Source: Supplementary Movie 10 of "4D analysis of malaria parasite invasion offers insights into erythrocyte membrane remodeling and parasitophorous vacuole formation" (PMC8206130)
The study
The authors use lattice light-sheet microscopy to film, in 3D over time, merozoites of the malaria parasite Plasmodium falciparum (3D7) meeting human erythrocytes in culture, and test what the host cell membrane and its cholesterol do in invasion.

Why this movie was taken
It is part of the cholesterol-depletion experiments. Erythrocytes were pre-treated with 1.5 mM methyl-β-cyclodextrin, which removes membrane cholesterol, then washed before imaging with untreated parasites. Magenta is the erythrocyte membrane (Di-4-ANEPPDHQ); cyan is the parasites (MitoTracker Deep Red, a mitochondrial dye). The movie opens with a text card, followed by a single-panel 3D volume rendering; in the matching figure a clipping plane cuts the cells open so the inside is visible. A clock (h:min:s) is printed at lower right and reads 0:03:06.396 in the last frame. The interval between volumes is not stated for this movie, and no scale bar is visible in the frames seen.

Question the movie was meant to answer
What happens, over time, to a merozoite and to the erythrocyte it contacts when that erythrocyte has been depleted of cholesterol?

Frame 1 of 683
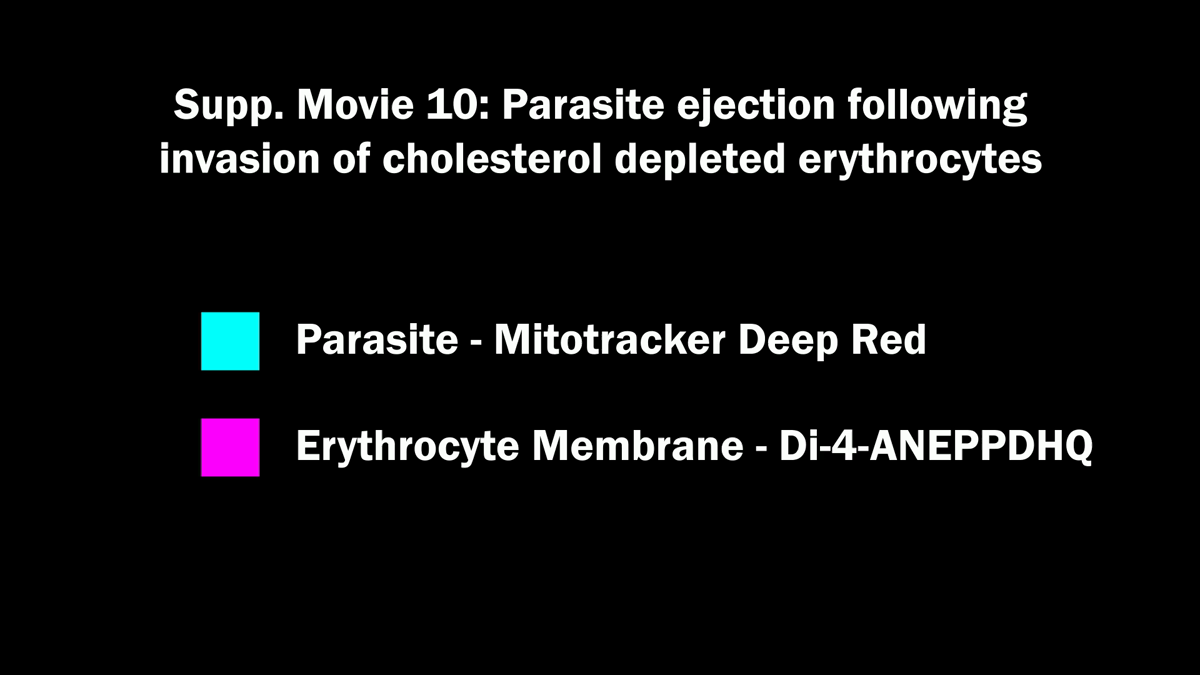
The system is a pair of cells: a *Plasmodium falciparum* merozoite, about 1–2 µm long, and the human erythrocyte it must enter to survive. From other work, the merozoite attaches, deforms the host surface, reorients its apical end and secretes rhoptry and microneme proteins. RON proteins inserted into the host membrane bind AMA1 on the parasite, forming a tight junction through which an actomyosin motor drives the parasite within tens of seconds. The erythrocyte membrane wraps around it, contributing lipid to the parasitophorous vacuole, which must then seal and pinch off from the surface.

Cholesterol helps set that membrane's order, bending stiffness and raft-like domains, so removing it with methyl-β-cyclodextrin tests which steps depend on these properties: attachment, entry, or vacuole sealing and retention. Di-4-ANEPPDHQ should trace the host membrane, including any pocket around the parasite, while MitoTracker locates the merozoite through its mitochondrion rather than outlining its whole body.

No cells are visible yet, so their starting state is unknown. The opening card announces parasite ejection after invasion, which would suggest that depletion spares entry but compromises a later step, probably vacuole closure or stability; the coming frames must show whether that holds.

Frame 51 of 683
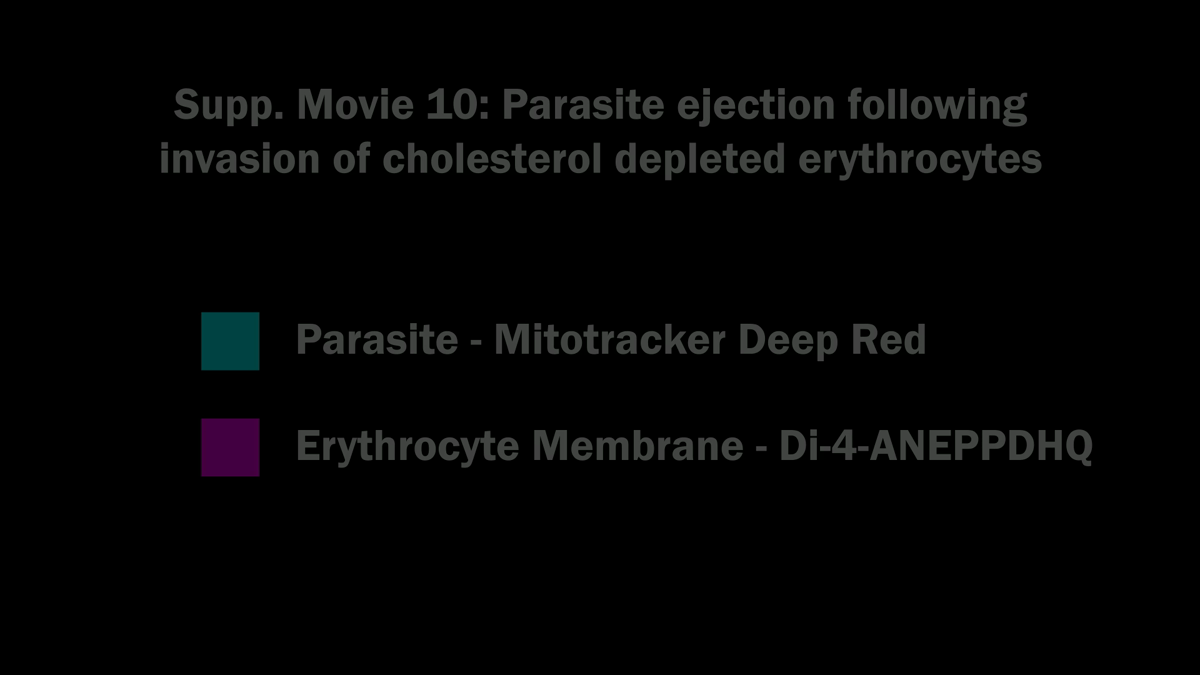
Neither the merozoite nor the erythrocyte has appeared yet: only the title card is fading, so this interval carries no biological change and no elapsed time on the cells' own clock. The dimming of the legend says nothing about MitoTracker or Di-4-ANEPPDHQ signal, and the idea that cholesterol depletion spares entry but weakens vacuole closure or stability remains untested.

When the cells appear, the first thing to establish is whether the parasite is still outside the host or already within it. An ejection after true invasion would require the parasite's mitochondrial signal to lie inside the erythrocyte's membrane outline, ideally in a membrane-lined pocket, before it moves back out. A merozoite that only indents the surface and then detaches would instead point to failed entry.

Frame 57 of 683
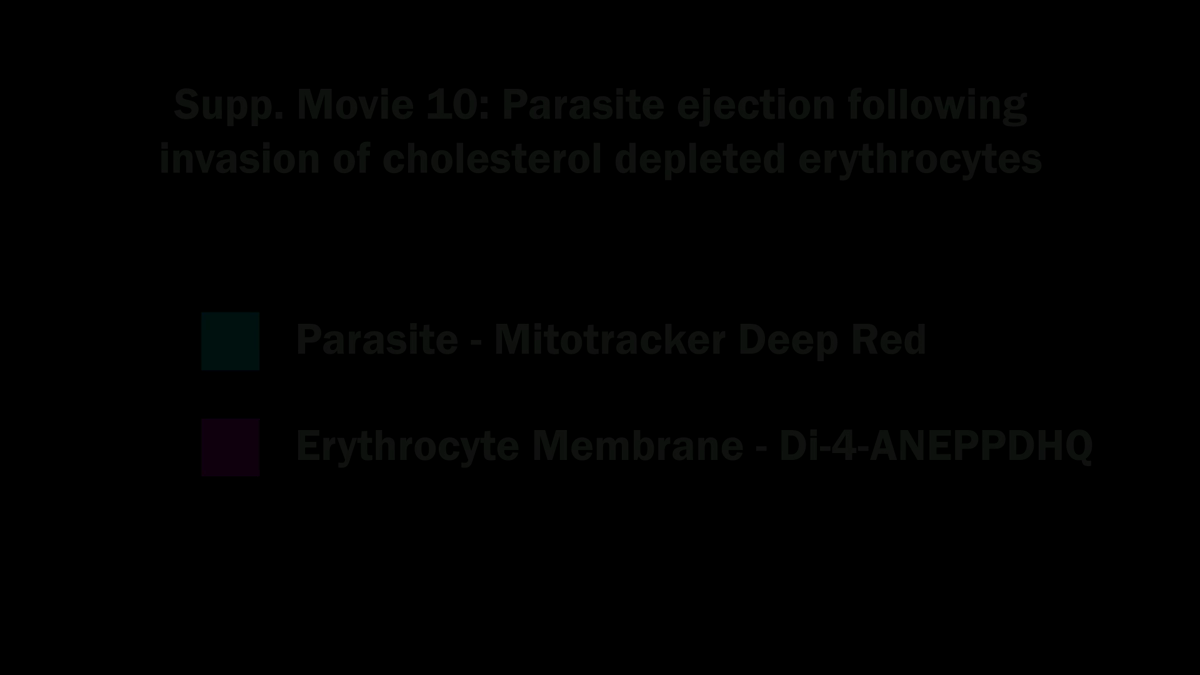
The merozoite and the cholesterol-depleted erythrocyte are still out of view while the title card finishes fading, so the system shows no change here and the cells' own clock has not started. This interval neither supports nor weakens the idea that depletion spares entry but undermines vacuole sealing or retention.

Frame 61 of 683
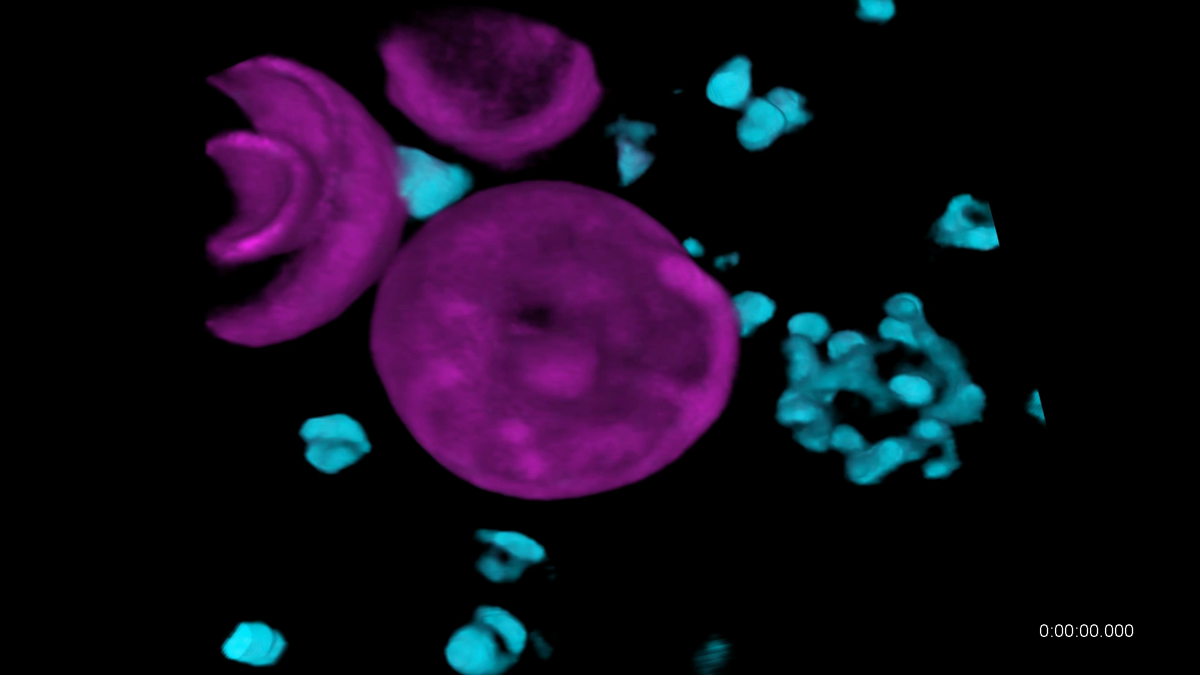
The cells come into view as the clock starts, and free parasites surround three cholesterol-depleted erythrocytes, one cut open by the edge of the imaged volume. Depletion has not destroyed these hosts: the central cell keeps a broad, continuous Di-4-ANEPPDHQ-labelled surface, with uneven signal that could be folds or dimpling.

One merozoite lies against this cell's rim, beside a bright membrane ridge, and another is wedged between it and its neighbour. Both signals appear outside the hosts, so these are contacts or near-contacts; attachment and invasion are not yet shown. The ridge might be early deformation or simply the cell's shape.

Nearby, a dozen or more parasites form a ring-like cluster, probably daughter merozoites of one schizont; without a labelled membrane around them, egress cannot be judged. Correcting my first note, MitoTracker fills merozoite-sized bodies here, so it roughly reports the parasite's position and extent.

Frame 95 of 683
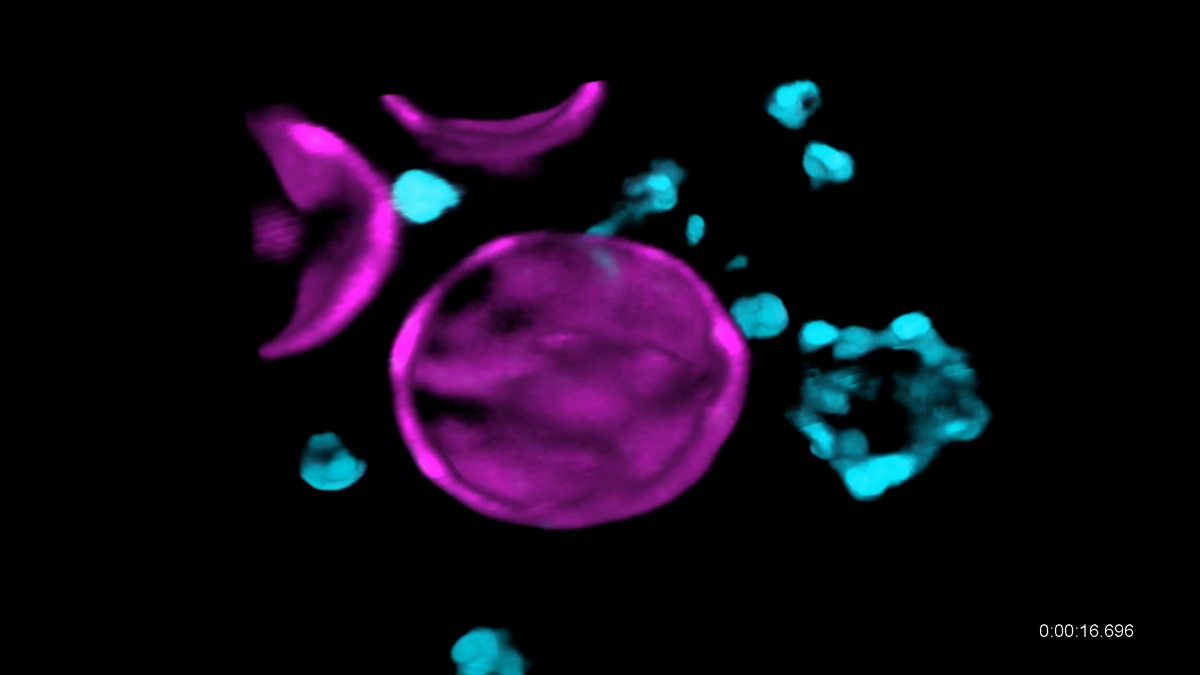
The merozoite at the central erythrocyte's rim holds its place for about 17 seconds while several free parasites drift around it, so it is probably attached rather than passing by. Next to it, the broad membrane ridge narrows within about 2.5 seconds to a compact Di-4-ANEPPDHQ-bright spot that stays beside the parasite. This could be local folding as the merozoite pulls on the membrane, though its later brightening coincides with the cells being cut open.

The cut view shows the parasite still outside the membrane outline, with no pocket around it, so entry is not shown. The merozoite once described as wedged now touches only the neighbouring cell in this plane. Another parasite signal near the central cell's upper edge stretches toward the membrane, with a faint patch inside the outline; depth overlap could explain that.

The cluster stays together around an unlabelled centre, probably the residual body, so no dispersal is seen.

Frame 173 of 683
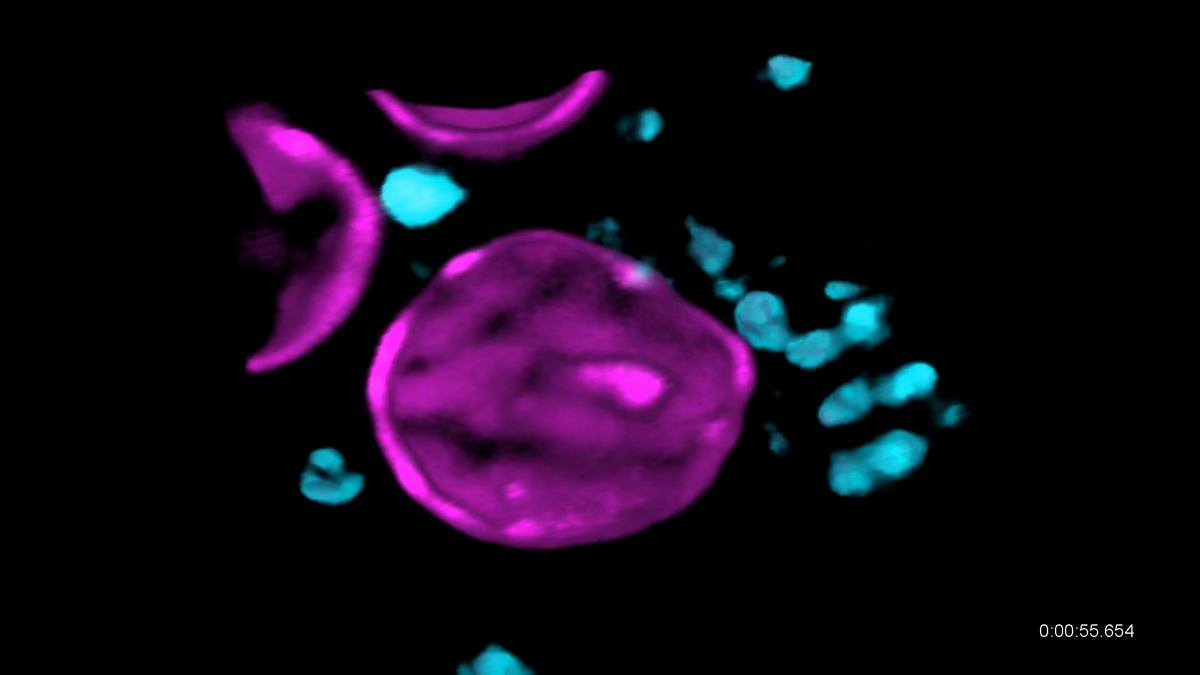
A merozoite is now strongly deforming the cholesterol-depleted erythrocyte at its upper shoulder, and the host membrane then springs back. At about 49–52 seconds the shoulder bows inward and strong MitoTracker signal lies within the host outline in a Di-4-ANEPPDHQ-bright cup. By about 54 seconds the cup is shallower and opens at the surface, and by 56 only faint parasite signal remains beside a bright patch on the flattened edge. Because the host's outline changes with the cup over successive volumes, a shifted cut alone is unlikely.

This wrap-and-recoil resembles the pre-invasion phase known from untreated cells, when merozoites deform the host in waves, averaging about 10 seconds, and a brief rest follows [PMC4344246]. Cholesterol loss therefore does not abolish deformation. An abortive first entry would look similar. An elongated internal membrane feature brightens at the same time, probably the host's dimple folding. The earlier faint internal patch may have been this merozoite, but continuity is uncertain.

The rim merozoite stays outside and its adjacent membrane spot spreads into a band, weakening my idea that it was pulling the membrane inward. From about 35 seconds the cluster loosens into separate bodies, but most remain grouped.

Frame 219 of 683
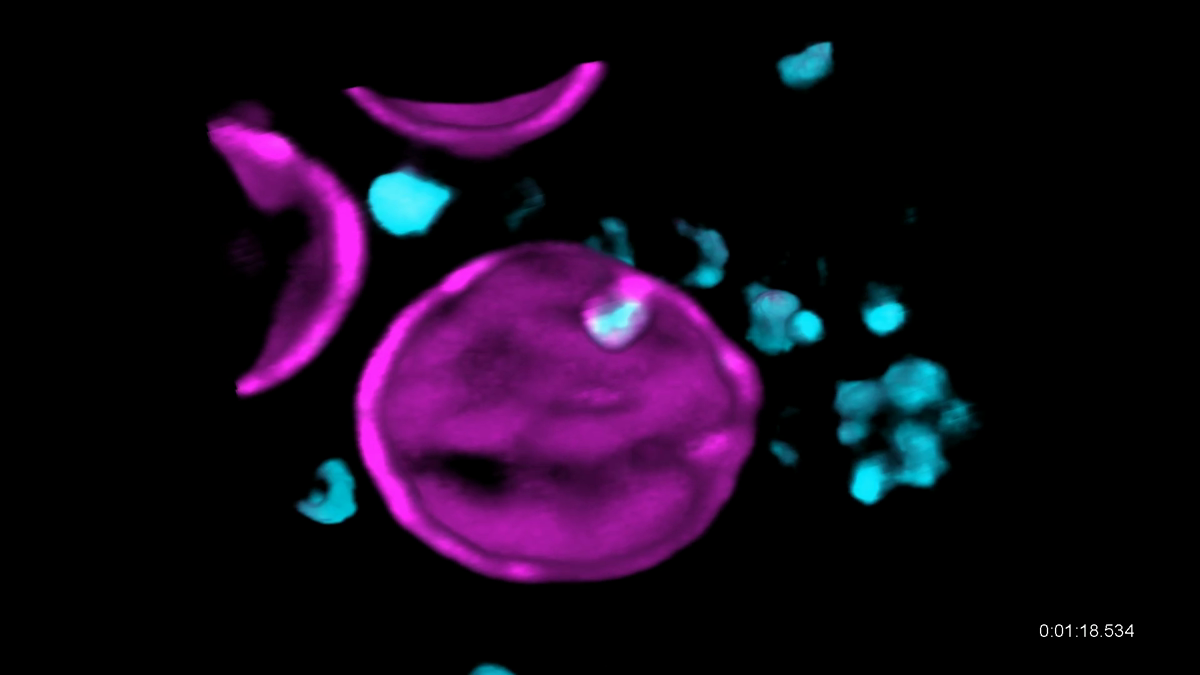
A merozoite is now driving into the cholesterol-depleted erythrocyte, and the host membrane is wrapping around it. At about 59–64 seconds, Di-4-ANEPPDHQ-bright membrane makes a shallow cup at the upper shoulder. By 67 seconds it is a deep pocket holding MitoTracker signal, and by 78 seconds a rounded compartment surrounds the parasite, so most of the inward movement takes roughly 15 seconds. That is close to the 10–11 seconds averaged in untreated cells [PMC4344246]. It fits motor-driven entry through a tight junction, although neither is labelled, and shows that this depletion does not block internalisation.

The compartment remains joined to the surface by a bright membrane patch, probably folded or narrowing neck membrane. Whether it has sealed cannot be resolved, and that is where cholesterol loss might matter.

The host regains a rounder shoulder and its bright internal fold fades, suggesting the deformation is relaxing. This pocket grows progressively from the site where the membrane had recoiled, so the earlier wrap probably prepared this entry. Several neighbouring merozoites remain clustered, so dispersal is incomplete.

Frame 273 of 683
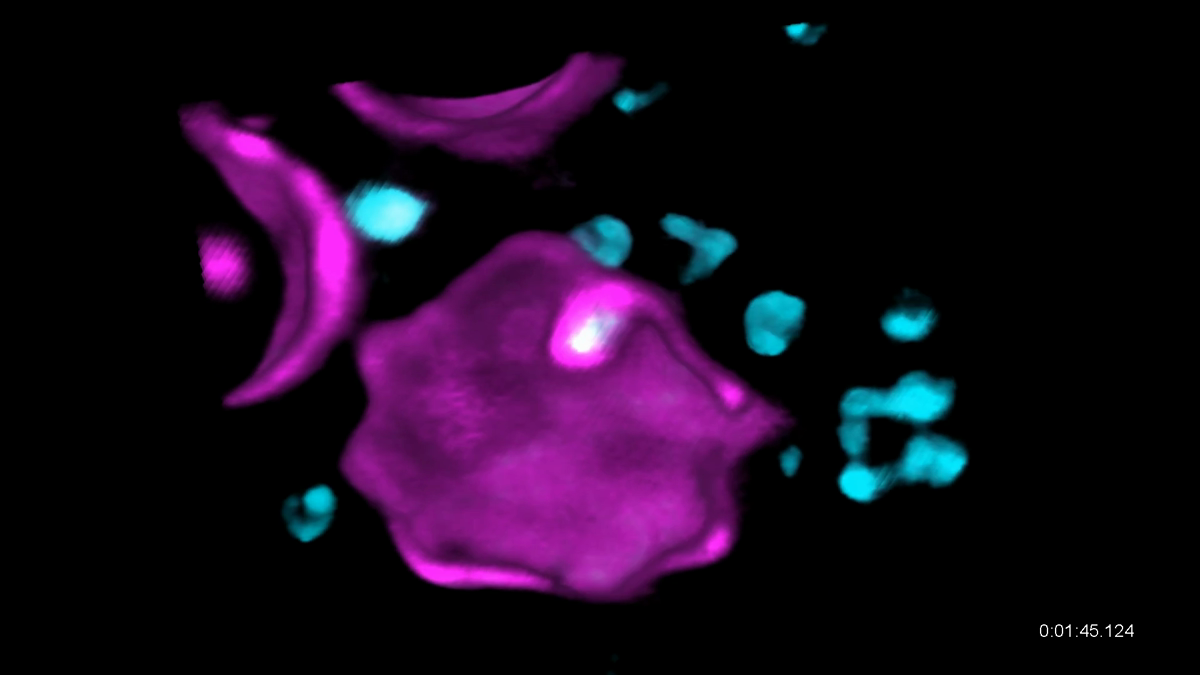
The invaded erythrocyte is now undergoing echinocytosis, while the merozoite stays inside it. The host keeps a smooth, rounded outline until about 92 seconds, turns angular by 96, and carries several blunt projections by 105, so crenation starts roughly 15–20 seconds after the compartment rounded up. The visible parts of the two neighbouring erythrocytes, treated the same way, stay smooth, which points to invasion as the trigger rather than cholesterol depletion or illumination alone. In other studies, echinocytosis commonly follows merozoite entry and has been linked to calcium influx, ion loss and dehydration, or parasite secretions; none is measured here.

The compartment still reaches the host surface, and its Di-4-ANEPPDHQ signal becomes brighter and more elongated around the parasite. Its membrane may be folding or bunching as the host contracts, though overlap in depth could add to this. I see neither a clear detachment of the vacuole nor outward movement, so sealing remains unresolved and ejection has not begun.

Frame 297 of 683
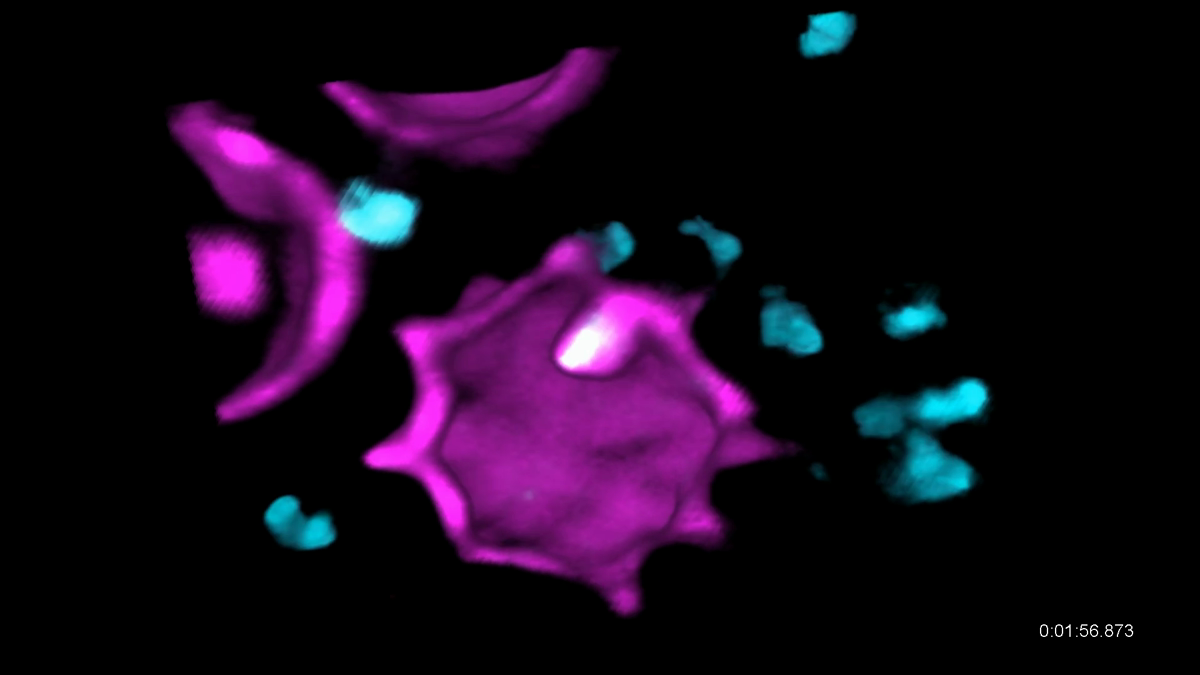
The invaded erythrocyte progresses from early crenation to a fully spiculated echinocyte. Its blunt bulges sharpen between about 105 and 113 seconds, the membrane between them bows inward, and the shape then changes little up to 117 seconds. The cell body narrows as the spicules form, so membrane is probably being redistributed into projections as volume falls or the outer leaflet expands relative to the inner one; neither is measured. The neighbours' visible portions stay smooth. In other studies, cholesterol depletion alone tends to favour cup-shaped cells rather than spiculated ones, which further supports invasion as the trigger.

The merozoite remains inside despite this contraction. Its MitoTracker signal dims near 111 seconds but returns by 113, so that is probably a shift relative to the cut plane rather than exit. It now sits at the compartment's inner end, with Di-4-ANEPPDHQ-bright membrane still linking it to the surface. This could be a persistent neck or a collapsed, already sealed fold. No ejection has begun.

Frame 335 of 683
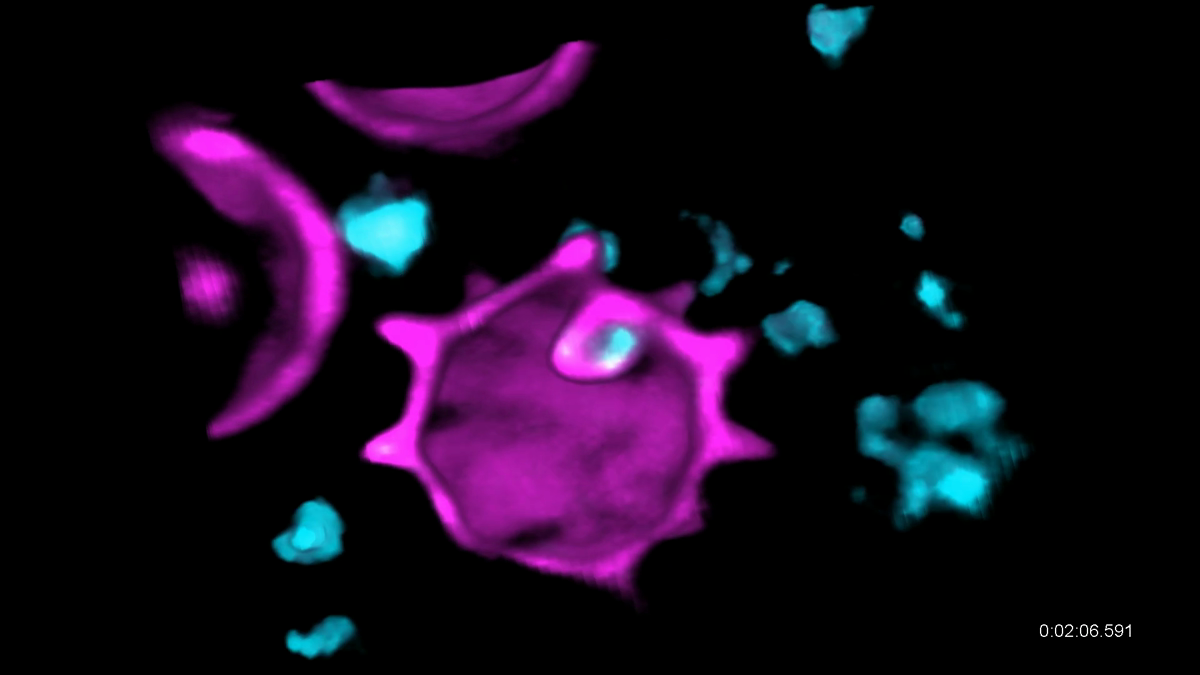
The merozoite is still enclosed and moves to and fro within its compartment. Its MitoTracker signal fills the inner end at about 122 seconds, lies farther back at 123–124, fills the inner end again by 125, and at 127 sits toward one side nearer the host surface, leaving Di-4-ANEPPDHQ-bright membrane without parasite signal at the inner end. The compartment itself barely moves and the shift has already reversed once, so rocking or turning is likelier than a first step toward ejection. In the same study's untreated cells, merozoites spin inside the vacuole after it seals, and this may be related. A changing cut plane could mimic it. The membrane link to the surface persists, which is compatible with an unsealed neck but does not prove one.

From about 2:00 the printed clock advances only about a second per new volume instead of the earlier 2.8, so its seconds may understate the time passing.

The host remains a spiculated echinocyte: its body rounds slightly and some spicules thicken at their bases, suggesting that crenation has nearly reached its full extent. The neighbouring erythrocyte stays smooth despite a merozoite resting against it, so contact alone is not enough to trigger crenation here.

